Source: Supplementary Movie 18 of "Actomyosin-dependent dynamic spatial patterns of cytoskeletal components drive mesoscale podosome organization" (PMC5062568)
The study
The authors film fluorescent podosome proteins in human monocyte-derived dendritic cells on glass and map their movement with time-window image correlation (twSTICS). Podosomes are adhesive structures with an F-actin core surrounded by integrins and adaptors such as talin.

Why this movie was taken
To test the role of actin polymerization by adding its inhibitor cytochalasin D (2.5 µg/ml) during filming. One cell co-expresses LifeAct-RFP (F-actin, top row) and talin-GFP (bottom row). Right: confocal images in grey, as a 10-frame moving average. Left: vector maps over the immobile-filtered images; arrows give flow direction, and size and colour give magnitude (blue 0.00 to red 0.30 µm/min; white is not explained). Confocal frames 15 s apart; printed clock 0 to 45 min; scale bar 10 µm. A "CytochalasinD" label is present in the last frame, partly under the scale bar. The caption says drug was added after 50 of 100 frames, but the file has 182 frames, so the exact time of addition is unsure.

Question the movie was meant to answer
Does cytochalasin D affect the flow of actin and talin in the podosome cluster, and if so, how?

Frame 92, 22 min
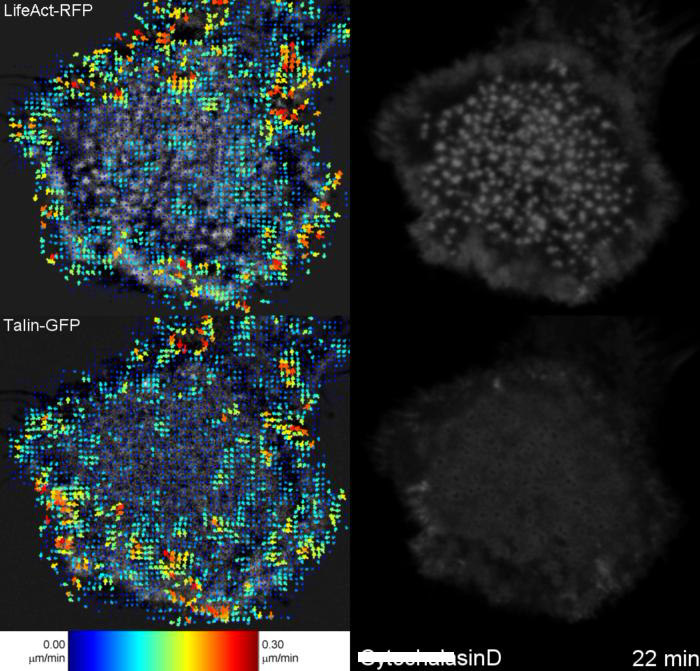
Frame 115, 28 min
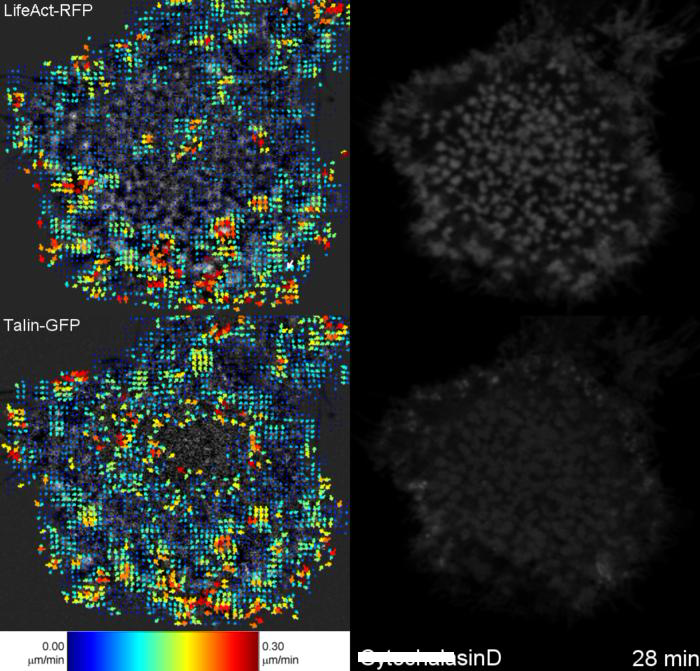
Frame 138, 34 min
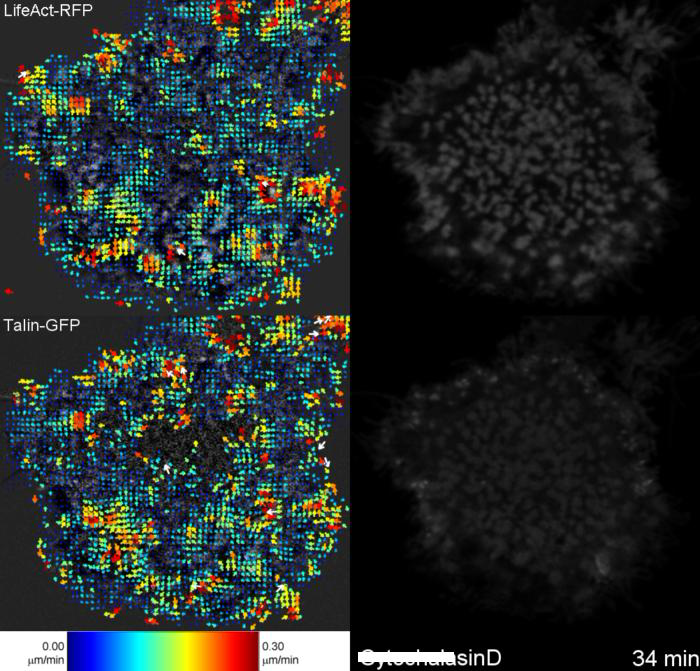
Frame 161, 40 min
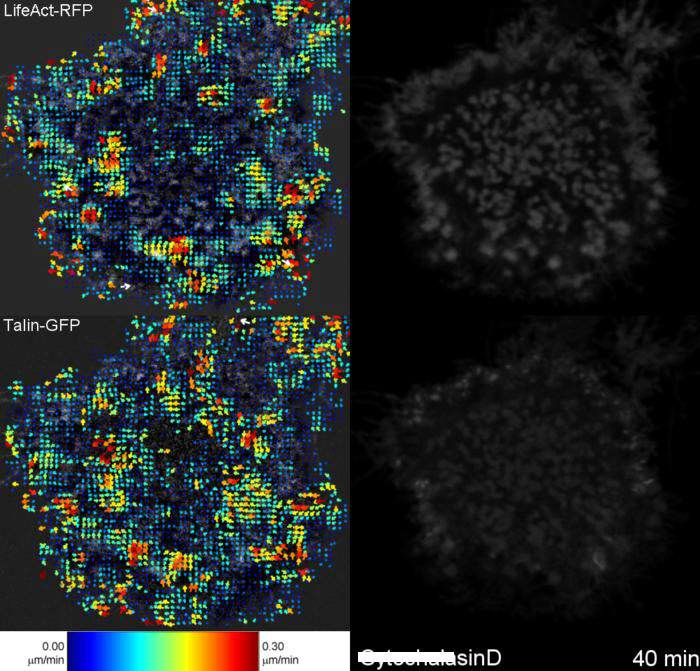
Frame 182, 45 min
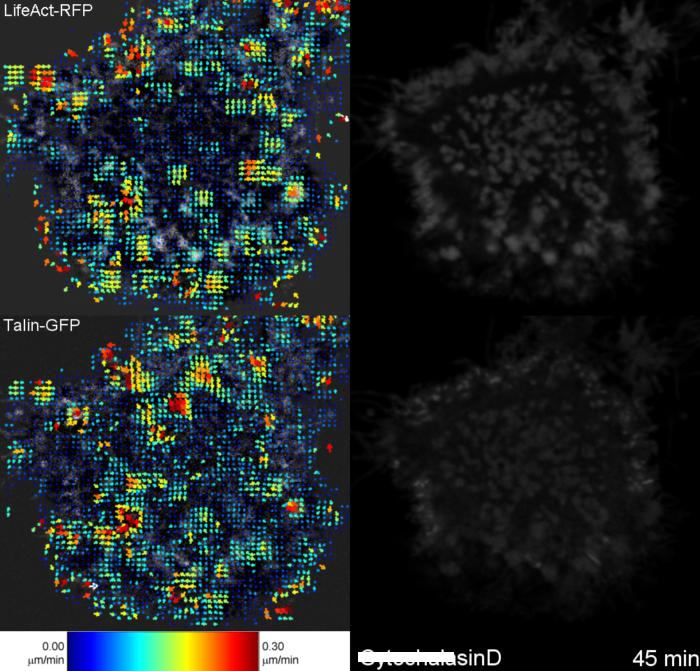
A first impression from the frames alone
Fast actin flow is largely lost while the podosome cores survive. Seen: fast actin patches are common among the cores up to frame 91. From frame 92 they almost vanish, while well-defined cores remain and persist for more than 20 min of drug-labelled filming. Established: cytochalasin D caps barbed ends. Inference: much of the movement between and around cores needs new polymerization, but a slowly exchanging filament pool may keep cores in place. Flow and core existence therefore separate, which argues against cores being purely short-lived treadmilling structures.

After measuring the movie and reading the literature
Actin flow slows but podosome cores persist
In the one cell filmed here, measured actin movement through a cluster of podosomes drops sharply at the start of the cytochalasin D recording and later partly returns, while most actin cores remain for over twenty minutes, much as the authors themselves report.

Podosome cores are dense actin columns tied together by radiating filaments. The question is whether blocking actin polymerization stops actin movement through the cluster while leaving cores standing. In this one cell it largely does, at least at first. The decisive tests, a vehicle filmed across the same pause and a measure of actin exchange in cores, are not in the file.

The file is two series joined between frames 91 and 92, where the drug label appears. In one fixed cluster mask, mean LifeAct vector speed falls from 0.167 to 0.056 um/min at the join and nodes above 0.2 um/min from 30% to 2%. The fraction of nodes with a vector hardly changes, 0.73 to 0.72. Flow then partly returns: LifeAct reaches 0.088 and talin 0.098, against 0.105 for talin before. Core number is 144 before, 139 after and 118 at the end, and 71% of cores match across the join once a small stage shift is removed. One LatA cell shows the same step; two untreated cells do not.

Dimming does not readily explain it. Speed falls threefold while brightness falls about a quarter, and imposing the later fade, rounding or noise on baseline frames leaves my simplified correlation speed at 0.044-0.048, against 0.046 for baseline and 0.034 under drug. This is a partial test, because the visible frames are already averaged. Fading static cores that leak through the immobile filter can pin vectors near zero (0.005 in simulation), so the lowest values just after the join are probably exaggerated.

The wider inference fails. More tracked cores last 90 frames under the drug (61% against 36%), and they move more slowly at first, but net displacement is not smaller and late values return toward baseline. Higher contrast may also help tracking. Capping blocks loss as well as gain at barbed ends, so frozen turnover and a stable pool would look alike. Cores also fade and clump.

The main result is not new. The source paper states and plots it, and a 2023 paper reports reduced flow and weaker core oscillation with the same drug and dose.

Two side points deserve a check by the authors. They attributed the lower mean speed to more empty regions, whereas this cell shows slower vectors. Fig. 7f (CytoD) and Supplementary Fig. 7d (LatA) appear by eye to plot the same points with different P values.

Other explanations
1. Dimming, bleaching or noise as main cause, about 7%. FOR: LifeAct dims. AGAINST: brightness ratio at series starts is 0.73 while speed falls threefold; later dimming to 0.44 brings no further fall; applying the drug-series fade, rounding or noise to baseline gives 0.044-0.048 against 0.046. Partial test only: noise was added after 10-frame averaging, and static frames with noise alone gave spurious 0.47 um/min, so my STICS fails on pure noise.
2. Fading static cores leaking through the immobile filter, pinning vectors near zero: likely contributes to the lowest values just after the cut (about 50%), less likely the main cause (about 10%). FOR: cores visible in filtered background, frames 92-100; simulated static cores with that fade give 0.005; speed is lowest at both ends of the drug series. AGAINST: with fade removed, 0.035 against 0.046 remains.
3. Medium addition, stage shift or refocus as main cause, about 10%. FOR: stage shift, haze changes, contrast up, no vehicle control. AGAINST: cores match after shift; reduced LifeAct flow lasts to the end.
4. Residual vectors are noise (authors' reading). AGAINST: LifeAct-talin speed maps agree better after the drug (0.32-0.46 vs 0.17; 0.02-0.06 time-shifted), neighbours 2 nodes apart correlate more (0.40 vs 0.24) and so do 5 apart (0.10-0.18 vs 0.01). FOR: directions were not tested, and both channels now show the same pattern (image correlation 0.19 to 0.81), so shared structure, fading or leakage may explain it. Undecided.

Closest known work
PMC5062568 (source, opened): same movie and same conclusion, flow falls and cores stay intact. Left over: core survival numbers and the slower-versus-missing vectors point, one cell.
PMC10202956 (2023, opened by passages): LifeAct-RFP dendritic cells, 2.5 ug/ml CytoD, 15 s frames, STICS; flow speed and core oscillation amplitude significantly reduced. Same effect; no core lifetime in the passages read, its figures not seen.
PMC6858452 (keyword search in text, no match for cytochalasin or latrunculin).
van den Dries et al. 2013 Nat Commun, named in the peer review for CytoD staining and FRAP at single podosomes: not found, not opened, and may already cover core turnover.

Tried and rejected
Dimming/noise as cause (partial test). Movie 9 as a pause control: rejected, nocodazole dissolves the cluster and the maps are blank at the joint. Per-frame core masks: rejected, mask grows 37,000 to 55,000 px at the cut; fixed mask used instead. Checks gave no output; rewritten as a check. Movie 15 frames 80-87 discarded, mask jumped to the whole cell. Claim that cores wander less overall: dropped, net displacement does not support it.

